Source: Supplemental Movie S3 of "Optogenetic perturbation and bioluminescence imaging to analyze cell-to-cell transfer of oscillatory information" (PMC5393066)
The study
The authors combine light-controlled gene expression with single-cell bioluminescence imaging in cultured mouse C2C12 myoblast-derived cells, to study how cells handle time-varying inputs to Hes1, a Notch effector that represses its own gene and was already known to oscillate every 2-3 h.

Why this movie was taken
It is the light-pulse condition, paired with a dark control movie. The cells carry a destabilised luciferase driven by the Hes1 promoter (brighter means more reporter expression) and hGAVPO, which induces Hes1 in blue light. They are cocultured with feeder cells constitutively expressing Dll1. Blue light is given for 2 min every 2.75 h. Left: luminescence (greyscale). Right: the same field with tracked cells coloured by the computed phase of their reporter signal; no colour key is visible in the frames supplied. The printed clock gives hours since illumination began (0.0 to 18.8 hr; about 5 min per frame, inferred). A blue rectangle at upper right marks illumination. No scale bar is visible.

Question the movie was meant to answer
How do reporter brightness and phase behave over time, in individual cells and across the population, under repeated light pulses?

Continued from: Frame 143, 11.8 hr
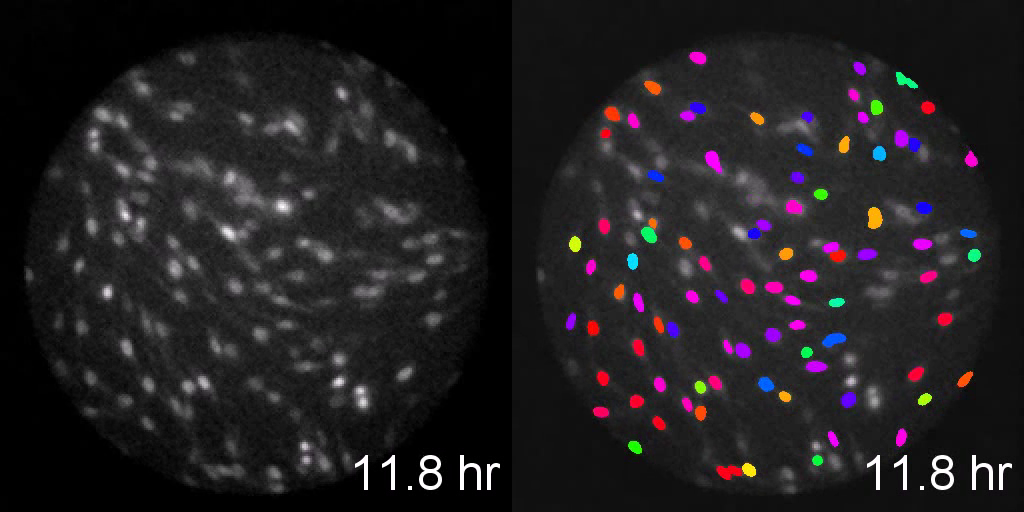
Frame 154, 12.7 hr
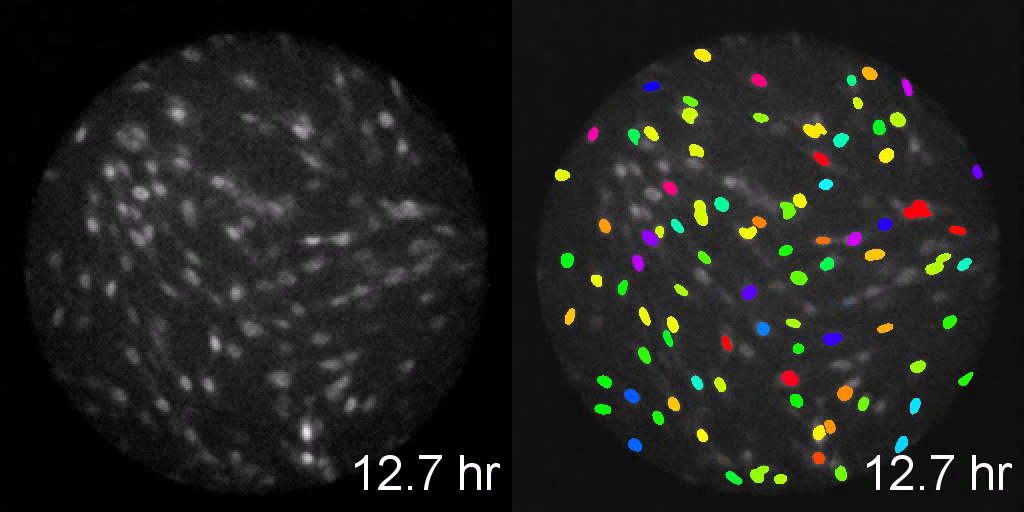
The reporter cells have passed the peak of their fifth burst and are repressing the Hes1 promoter again. Luminescence held high to about 12.2 h, roughly 1.1 h after the latest pulse, then dimmed across the field by 12.7 h. Most followed cells moved from rise through peak into decline, mostly between a quarter and nearly half a cycle in 0.9 h. Grouping was loosest around the peak, at about 12.3 h, and has only begun to recover. Hes1 from this burst, perhaps now joined by light-induced Hes1, probably closes the promoter.

Opposed cells kept their offset: two neighbours on the left moved from decline or trough only into early rise. A wide cell below centre barely left its trough; until about 11 h it had kept time with the majority, so cells can slip out of step as well as rejoin. A laggard above centre climbed toward its peak. Five pulses have therefore not captured everyone.

The divided cells toward the lower right dimmed as they separated and spread, supporting rounding as the cause of their brightness. The pair near the lower edge became unequal, one staying very bright; their quickly shifting phases probably reflect division rather than Hes1 cycling.

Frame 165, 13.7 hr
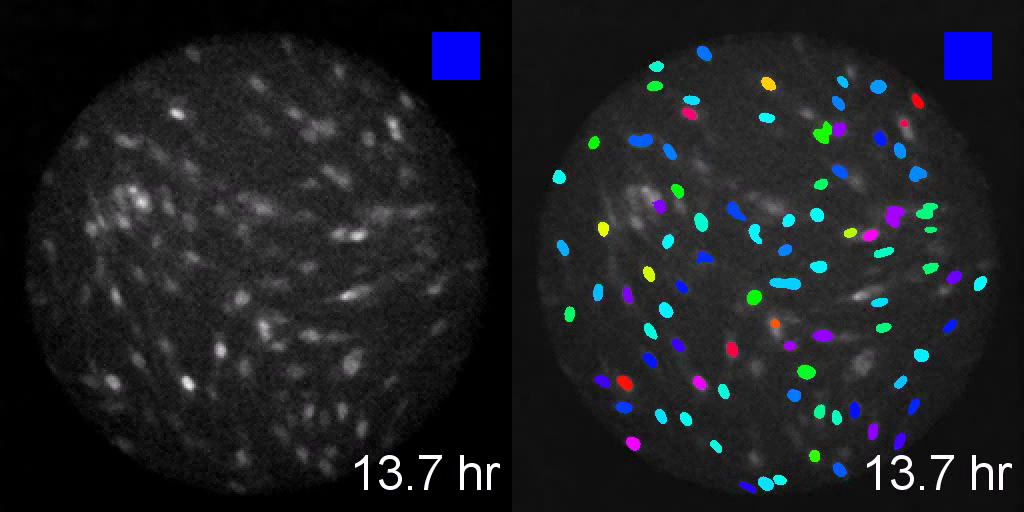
Most reporter cells are shutting the Hes1 promoter down after their fifth burst, and the new light pulse finds them in late decline, near the trough or just leaving it. Background luminescence across much of the field thinned to a low at about 13.4-13.5 h, while the majority advanced about a quarter to two fifths of a cycle in 0.9 h. Hes1 protein from that burst, perhaps supplemented after the 11 h pulse, probably maintains repression; the pulse now starting is too recent to act. The cells have regrouped to about the same tightness as at the previous pulse, with leaders toward the lower right already past the trough.

The few bright cells are now mostly those out of step. One just below centre swept through its peak into decline, more than half a cycle, and one on the left went from early rise to past its peak. Light therefore again meets them at different phases, with no sign of capture. A tight group on the left brightened, but it is largely untracked and crowding may add to its signal.

The very bright cell of the divided pair near the lower edge has faded, consistent with spreading after division.

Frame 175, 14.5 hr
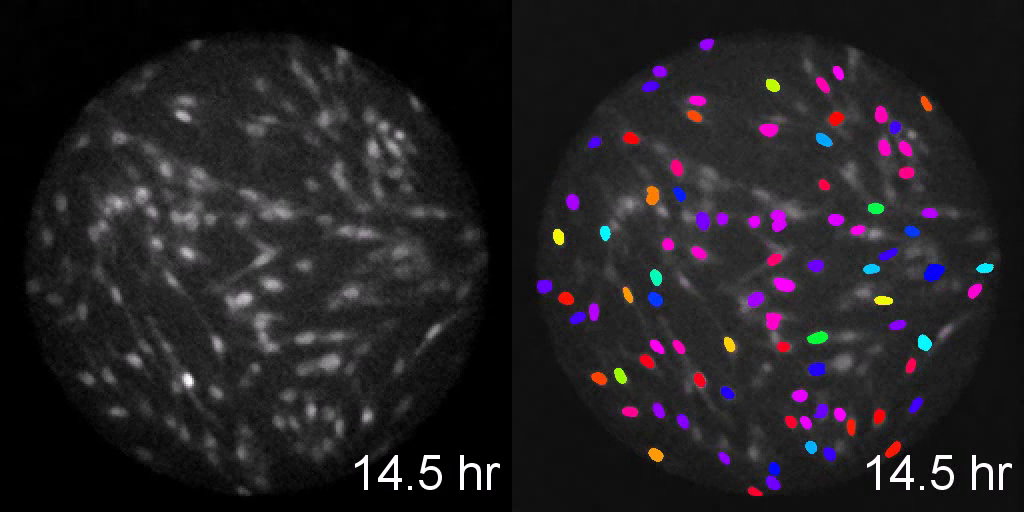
The reporter cells are turning the Hes1 promoter back on for a sixth wave. Luminescence was at its low at 13.4-13.5 h and then climbed across the field, and many faint cells reappeared as most followed cells moved from late decline or trough well into the rise, about a third of a cycle in 0.8 h. Hes1 protein from the fifth burst has probably decayed. Brightening was already visible at about 13.7-13.9 h, too soon for newly induced Hes1, and this low follows the last by about 2.7 h, so the population still runs at the light interval. Unlike in earlier cycles, the cells stay about as well grouped on this rise as they were at the pulse.

Out-of-step cells have not joined. One below and right of centre swept from rise through peak into late decline, more than half a cycle, and one on the left slid from its peak into decline. A cell near the upper edge, already declining, crept forward by less than an eighth. Several cells toward the right edge are only now leaving the trough. An abrupt phase jump just below centre is probably a tracking switch.

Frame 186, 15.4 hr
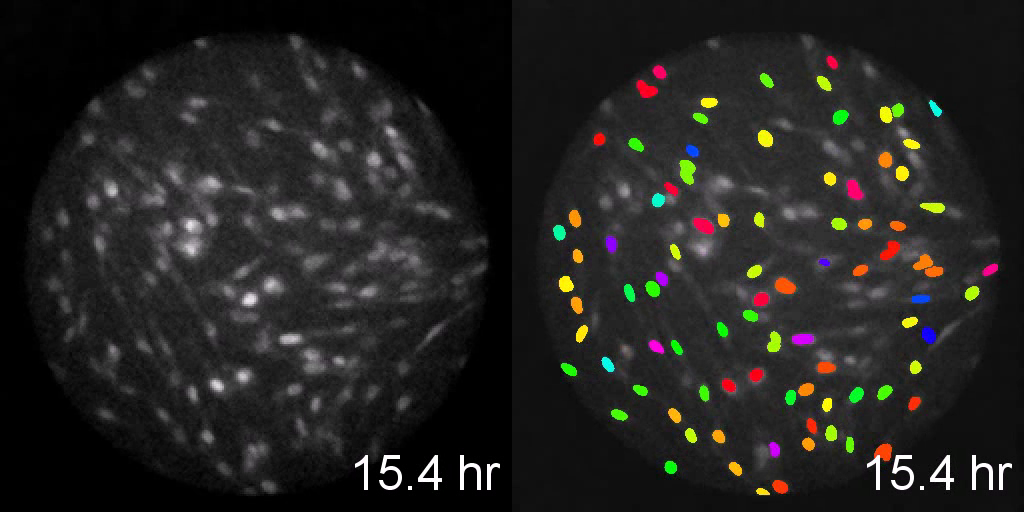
The reporter cells have crested their sixth burst of Hes1 promoter activity, and most are now repressing it. Luminescence held high until about 15.1 h, having peaked just over 1 h after the latest pulse began, then faded across much of the field. Most followed cells moved from rise through peak into decline, a quarter to two fifths of a cycle in 0.9 h, and stayed about equally well grouped throughout, without the marked loosening seen around earlier peaks. Hes1 made in this burst probably closes the promoter, with pulse-induced Hes1 perhaps now reinforcing it.

The cells still bright are mainly late ones. Two neighbours in the lower half climbed from trough or early rise to their peak as a brighter cell beside them dimmed into decline. A cell just below and right of centre went from late decline through its trough into rise, brightening, roughly a third of a cycle behind the majority. Others toward the right edge are only reaching their trough. The population rhythm thus still matches the light interval, while a minority remains uncaptured after six pulses.

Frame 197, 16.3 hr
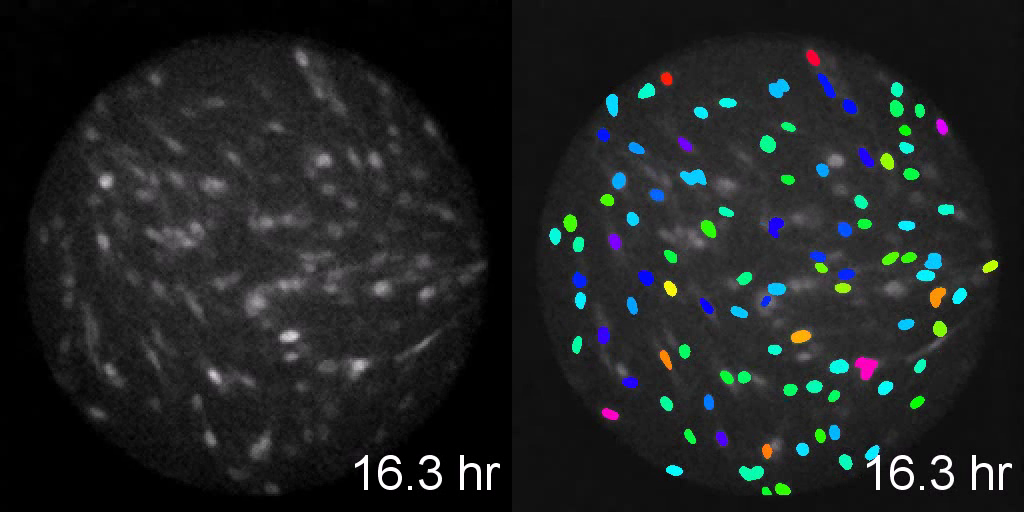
The reporter cells have switched the Hes1 promoter down after their sixth burst. Luminescence fades across the field, most clearly after about 16.0 h, while most followed cells move from early into mid or late decline or the trough, roughly a quarter to two fifths of a cycle in 0.9 h. They remain grouped, slightly more tightly than at the start of the decline. Hes1 protein from this burst, perhaps supplemented after the previous pulse, is probably repressing; the next pulse, due at about 16.5 h, has not begun.

Several late cells have rejoined the majority: the two neighbours in the lower half and a bright cell left of centre passed from their peak into decline and dimmed. The elongated cell just below and right of centre remains opposed, going from rise to around its peak and staying bright. Two cells near the right edge also left the trough and reached their peak or just beyond.

A cell toward the lower right became compact and bright by 15.7 h, then irregular and dimmer by 16.3 h, perhaps dividing, so its phase is unreliable.

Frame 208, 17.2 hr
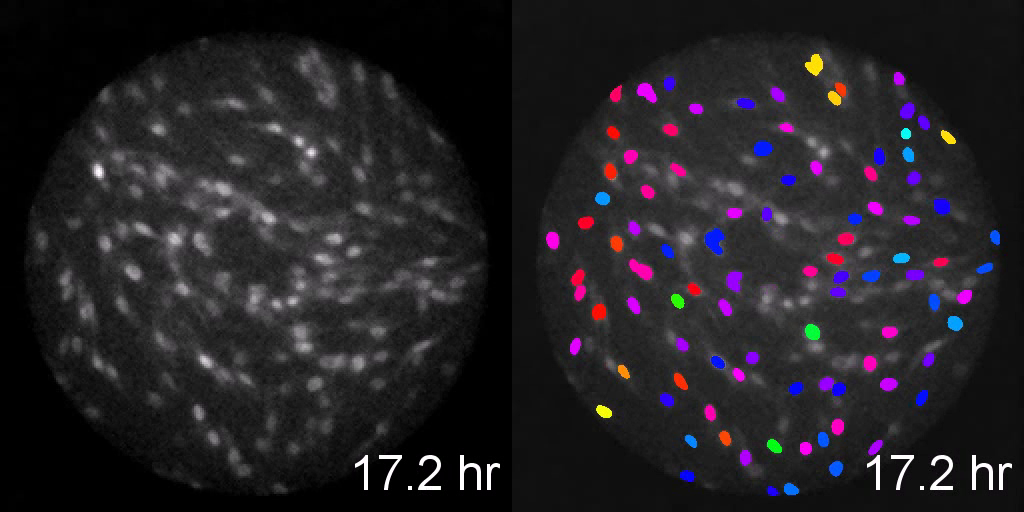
The reporter cells are switching the Hes1 promoter on for a seventh wave. Luminescence was lowest at about 16.3-16.4 h, then climbed across the field, clearly by 16.8 h, as most followed cells moved from decline or trough into the rise, about a third of a cycle in 0.9 h. Hes1 protein from the sixth burst has probably decayed. The pulse due at 16.5 h leaves too little time for its Hes1 to explain this rise. This low follows the last by about 2.9 h, so the population rhythm still roughly matches the light interval.

The cells rise together this time. Grouping tightened to about 17.0 h, to its closest since the first cycle, and has barely loosened since, unlike the spreading on earlier rises. Some stragglers remain: a bright cell in the upper left reached its peak, covering nearly half a cycle, while some cells toward the upper right advanced only about a sixth through their decline. The opposed cell just below and right of centre passed its peak into decline and dimmed, remaining uncaptured.

Abrupt phase changes in a merged central object and the suspected dividing cell toward the lower right are probably tracking errors.

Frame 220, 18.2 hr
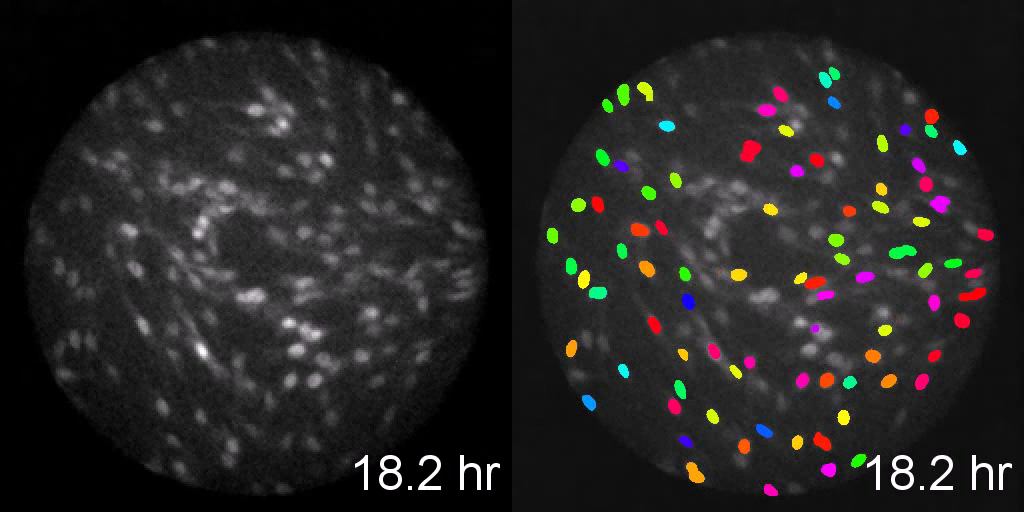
Most reporter cells have passed the peak of their seventh burst of Hes1 promoter activity and are beginning to repress it. Luminescence stayed high until about 17.6-17.7 h, roughly 1.1 h after the pulse due at 16.5 h, then thinned, most clearly in the left part of the field. Many followed cells advanced a third of a cycle or more in 1.0 h; the bright cell in the upper left went from its peak well into decline and dimmed. Accumulating Hes1, perhaps supplemented by light, probably closes the promoter.

The usual bunching is looser this time. Cells along the left edge are well into decline, while several at the right edge and above centre are only nearing their peak. A cell below and left of centre left its trough late and is now the brightest. The opposed cell just below and right of centre passed its trough into rise, though its tracked outline is now small. This could be phase drift, or less reliable phase estimates near the recording's end.

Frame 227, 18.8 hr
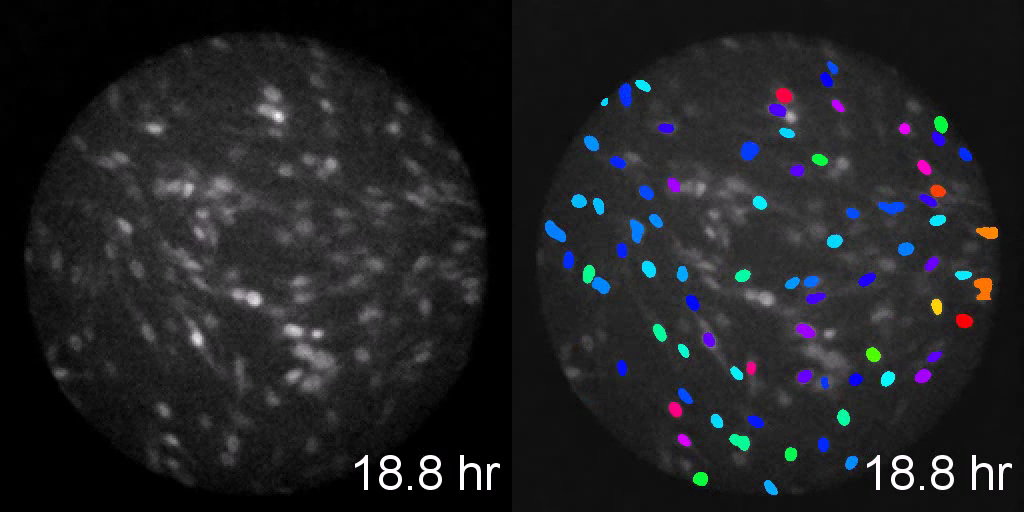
The reporter cells are turning the Hes1 promoter down after their seventh burst. Luminescence fades modestly across most of the field in 0.6 h, and cells along the left edge move from decline toward the trough. Hes1 protein from this burst, perhaps with some induced by the pulse due at 16.5 h, probably holds the promoter down. The next pulse, due at 19.25 h, would again have met mostly low or falling cells.

The sudden gathering near the trough is probably exaggerated. Several cells near their peak jump about half a cycle, far faster than earlier declines, while the brightest cell, below and left of centre, steps backward in phase yet stays bright. Phase estimates commonly fail at a recording's end, so the looser grouping at 18.2 h, and the opposed cell's last reading, deserve less weight.

Seven bursts have kept the light interval, peaking about 1-1.4 h after pulses, while a changing minority was out of step. In the paired dark movie individual cells cycle with a similar period, but their phases stay scattered and the population shows no repeated common waves. This fits partial entrainment of the population by light.

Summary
Each C2C12-derived cell runs a negative-feedback loop: Hes1 represses its own promoter, then decays, and transcription resumes. Short-lived luciferase reports promoter activity, Dll1 from feeder cells should sustain Notch drive, and blue light adds Hes1 through hGAVPO. Hes1 protein itself was not imaged.

At 0 h cells differed in brightness and were loosely grouped in trough and rise. The population then made seven bursts of promoter activity, near 0.9, 4.0, 6.8, 9.2, 12.0, 14.9 and 17.7 h, with lows near 2.7, 5.1, 8.1, 10.7, 13.5 and 16.4 h, at or just before each pulse. The first swing was deepest: tracked cells dimmed more than twofold, later only about 1.2-1.4-fold, while the field's baseline slowly brightened. Each rise began too soon for newly induced Hes1 to explain it; decay of earlier Hes1 probably released the promoter, while light-induced Hes1 may have reinforced the next shutdown. At least four cells divided, one by about 10.7 h and three between 11.2 and 11.8 h.

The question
Individual cells brighten and dim repeatedly while their phase advances in one order. Collectively, they keep the 2.75 h light interval for seven cycles, peaking 1-1.4 h after pulses. Grouping was tightest in the first decline, looser afterwards, and up to about 13 h it closed before each pulse and reopened toward each peak; later it stayed more even.

In the paired dark movie cells cycle with a similar period, about 2.7-3 h, yet never share a phase. On a scale from 0 (scattered) to 1 (identical), alignment averaged about 0.5 with light and 0.14 without. About a fifth of illuminated cells lay more than a quarter cycle from the mean, against two fifths in the dark. Light therefore probably holds most cells partly in step. Two limits remain: the dark dish is a separate culture that started ungrouped, and light without hGAVPO was not shown in these two movies. Phases after about 18 h are unreliable.

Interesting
First, the out-of-step minority changes. A cell above centre slipped behind near 6 h by lingering in its trough, then rejoined after dividing; another, below and right of centre, kept time until about 11 h, then stayed off. Some other cells stayed opposed for over a cycle. Noise in leaving repression probably causes such slips, and variable hGAVPO or Notch input could decide who is recaptured. The slips are fairly certain, the cause unknown. Measuring hGAVPO and Hes1 in the same cells, and pulsing at chosen phases, would test this.

Second, phase ran only about a fifth to a quarter slower in late decline and trough than around the peak, in light and dark alike. A shared uneven waveform thus explains little of the grouping. Of 15 cleanly tracked cells late in their rise at a pulse, 12 were back in the trough half of the cycle at the next, against 10 of 29 dark cells after the same interval, as expected if added Hes1 shifts off-phase cells. Numbers are small; raw single-cell traces would help.

Third, cells brightened on rounding, split, then dimmed; one sister pair was briefly unequal. Rounding probably concentrates light, although division could also reset Hes1 or partition it unequally. Confidence in any reset is low. A constitutive luciferase of another colour would correct for shape, and sister phases could then be followed.

